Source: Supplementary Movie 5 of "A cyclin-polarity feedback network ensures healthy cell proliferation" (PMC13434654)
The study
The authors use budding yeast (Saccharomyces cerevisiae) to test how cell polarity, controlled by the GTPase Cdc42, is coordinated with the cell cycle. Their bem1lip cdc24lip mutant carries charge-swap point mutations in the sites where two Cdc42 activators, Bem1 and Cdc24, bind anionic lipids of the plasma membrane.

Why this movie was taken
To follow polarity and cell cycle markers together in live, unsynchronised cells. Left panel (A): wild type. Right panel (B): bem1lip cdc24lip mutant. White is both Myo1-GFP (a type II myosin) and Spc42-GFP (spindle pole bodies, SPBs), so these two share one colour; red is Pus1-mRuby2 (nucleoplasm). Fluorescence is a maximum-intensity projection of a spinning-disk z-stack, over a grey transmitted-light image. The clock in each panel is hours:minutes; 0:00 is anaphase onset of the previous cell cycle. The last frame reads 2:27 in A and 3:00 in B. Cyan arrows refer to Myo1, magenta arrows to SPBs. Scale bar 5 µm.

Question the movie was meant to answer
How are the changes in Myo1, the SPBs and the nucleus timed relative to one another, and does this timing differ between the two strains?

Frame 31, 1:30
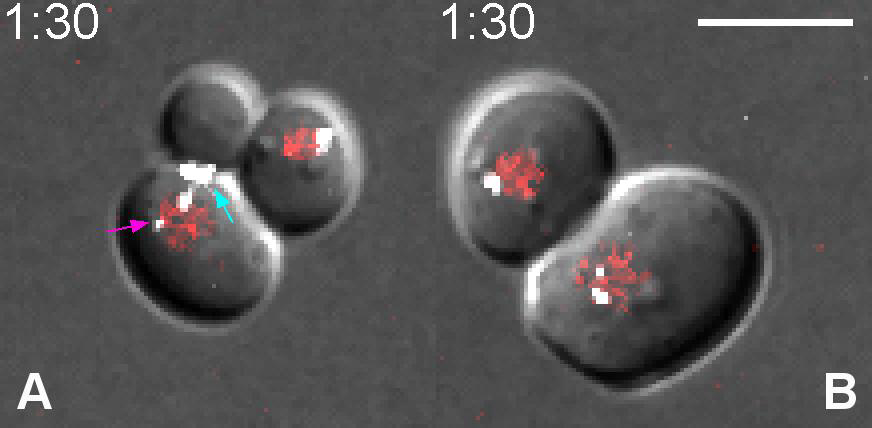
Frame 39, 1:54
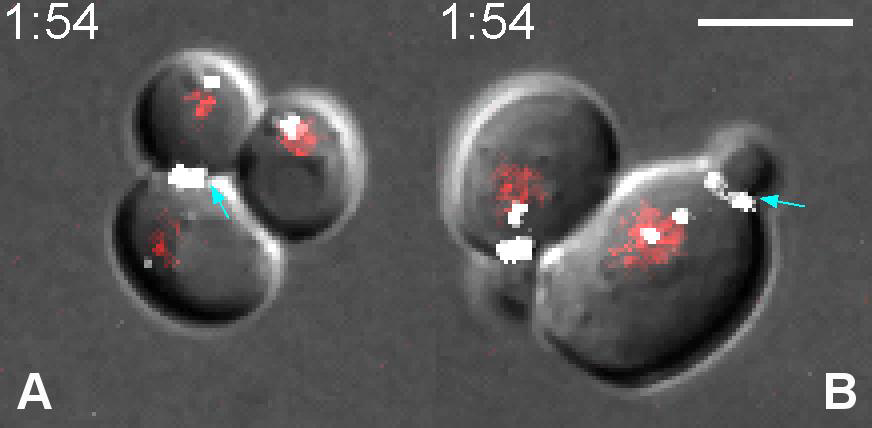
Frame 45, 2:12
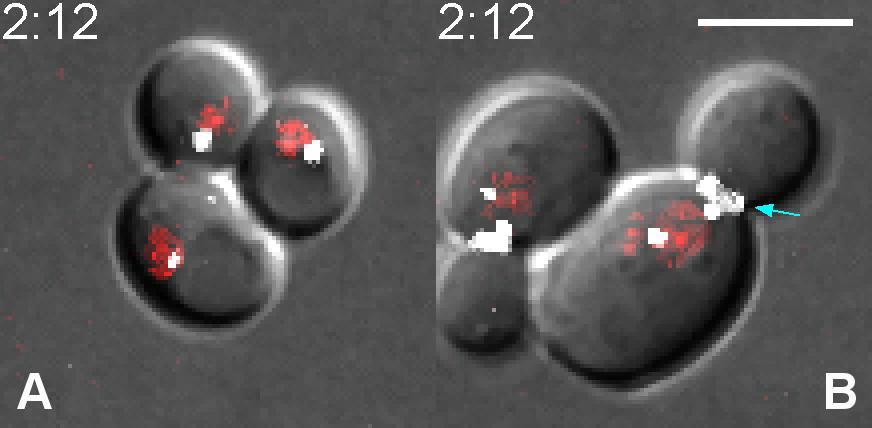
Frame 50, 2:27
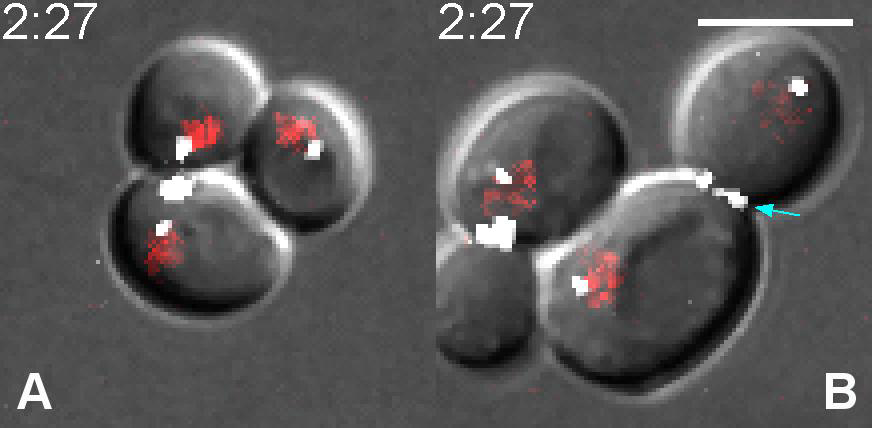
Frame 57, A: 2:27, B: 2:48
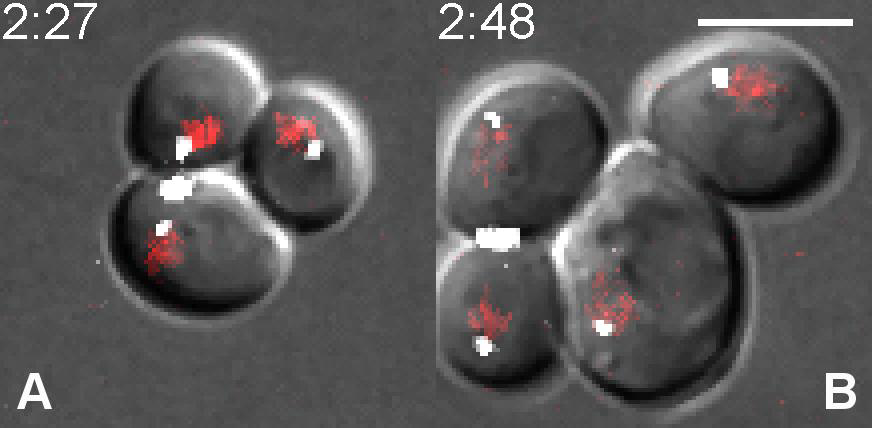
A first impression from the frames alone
The mutant mother that separated her SPBs before polarising seems to keep the larger Spc42 spot, whereas the larger spot goes to the bud in cells that polarised first. Seen: in wild type the bud-bound Spc42 spot is the larger one at 0:00 and at 1:48-1:54, and the mother's spot is faint. In the mutant mother the pole farther from the bud is usually the larger one at 1:54-2:06, and the mother's spot stays at least as large after anaphase (2:18-2:27). In the mutant daughter, which polarised before resolving two SPBs, the bud's spot looks larger at 2:48. Known: the old, usually brighter SPB normally goes to the bud, through asymmetric cytoplasmic microtubules and Kar9. Inference: a spindle built before a bud site exists may lack the cue that assigns the old pole to the bud, so late polarity could randomise or invert SPB inheritance. The spots look saturated and there is one cell per case, so confidence is low.

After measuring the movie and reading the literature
Mutant yeast's spindle poles look equal, not swapped
In the three mutant divisions of this movie the two spindle-pole spots look about equal after the nucleus divides, whichever event came first, so spot size does not show that late polarity made the mother keep the older pole.

The decisive tests, unclipped summed intensity and an independent marker of pole age, cannot be run on this movie, and the one internal control available came out against the claim.

In budding yeast the older spindle pole normally enters the bud and often looks brighter. The first reader proposed that a mutant mother that separated her poles before choosing a bud site kept the larger, presumably older, pole, whereas cells that polarised first sent it to the bud.

The wild-type half is right: in 2 of 2 divisions the bud's spot is two to three times the area of the mother's (median mother/bud 0.31 in the second). The measurement can therefore see asymmetry in these clipped images.

The mutant half is only partly right. The mother's poles are about 1.9-fold unequal just after separation and equal by 1:51. With the bud present, the far pole is slightly larger (1.2-1.3, p=0.06-0.22, one spindle). After anaphase the ratio is 1.03-1.10. In the mutant daughter, which polarised first, the bud's spot is larger in 0 of 6 frames (median 1.29), and the previous mutant division was also near equal (1.15). So 3 of 3 mutant divisions here look equal or slightly mother-heavy, whatever the order.

Other movies are mixed. In Movie 6, one spindle-first cell has the larger spot in the mother in 8 of 8 frames (1.45); in Movie 8, one has it in the bud early in anaphase (0.89), drifting to the mother later. Two bud-first mutants keep the larger spot in the bud (0.49, 0.69). But the Movie 6 wild-type cell also becomes mother-larger in its last three frames, so such a ratio is not special to spindle-first cells.

The best explanation, untested as to cause, is that the newer pole catches up during the mutant's longer wait before anaphase (43 min in controls, 64-177 min in mutant classes), as pole cores grow in metaphase arrest (PMC2980476), and clipping flattens the rest. Across 8 divisions the ratio follows interval (rho 0.71, p=0.05) about as well as order (0.62, p=0.10), and the two bud-first mutants with 45-60 min intervals go against interval alone.

Pole age cannot be followed: the spots are equal when the spindle turns between frames 38 and 39. The paper shows similar spots in Supplementary Fig. 3a without comment and says nothing of pole inheritance in the text searched. Slow-maturing Spc42-RFP (PMC7669271), scored by order and by delay, would decide it.

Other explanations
1. Late polarity inverts or randomises old-pole inheritance (first reader); about 8% as shown for this cell, true frequency in the mutant cannot be told. For: far pole slightly larger in frames 39-44; Movie 6 B left cell, mother spot larger in 8 of 8 frames, 1.45. Over the 3 spindle-first cells, 1 is clearly mother-larger, 1 about equal, 1 bud-larger. Against: the normal-order mutant daughter is at least as mother-heavy (1.29); Movie 8 C is 0.89 early; the wild-type cell of Movie 6 also reads mother-larger in its last three frames (67/98, 56/97, 100/117; a check, frames 34-36, not in a check's median), so a ratio near 1.4 after anaphase is not special to spindle-first cells. Movie 8 C also drifts to mother-larger in most frames after 35, also outside a check's median. Size cannot carry pole identity across frames 38-39, when poles are equal and the spindle turns. 
2. Display clipping and focus alone; about 25%. For: hard-threshold overlay, mostly saturated spots, panels possibly scaled differently, mutant previous division also equal. Against: the same panel shows a 1.9-fold difference at frames 29-37. 
3. Equal poles in every mutant division regardless of order or delay; about 10%. For: 3 of 3 divisions in panel B. Against: 2 of 3 bud-first mutant divisions measured (Movies 6 and 8) are asymmetric.

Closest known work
Nearest opened: PMC2980476, SPB core grows late in the cycle and in metaphase arrest, with Spc42-GFP and Spc110-GFP quantified; same: offers a cause for lost size difference after delay; differs: no polarity mutant, no inheritance. 
PMC7669271 (opened): old pole goes to the bud in wild type and is randomised when Cdc5 is inhibited, scored with slow-folding Spc42-RFP or Spc110-dsRed; same question, right assay; differs: not late polarity. 
PMC7470843 (opened): old pole contacts the bud by SPB separation; intrinsic CDK-dependent Spc72 asymmetry plus extrinsic cues; differs: no spindle-first cells in the passages read. 
PMC7895971 (search opening only): Kar9 asymmetry poorly coupled to stable alignment. 
No paper found on SPB inheritance in cells that separate poles before polarising. What is left as new: only the untested question, no result.

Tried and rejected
Automatic top-hat segmentation inflated spots on dark cell shadow; replaced by absolute thresholds at 190, 225 and 245 with hand-checked positions. One script gave no output and was rerun as a check. The wild-type previous-cycle summary in a check mixed in a bright cell-edge patch and was recomputed by hand from a check. A check's medians use early-anaphase windows chosen by hand; later frames of Movie 6 wild type and Movie 8 C, listed in checks, move toward mother-larger. Movie 6 C left cell gave no clean pair. Following old-pole identity by size failed at frames 38-39. Interval against order on 8 divisions cannot separate the two.

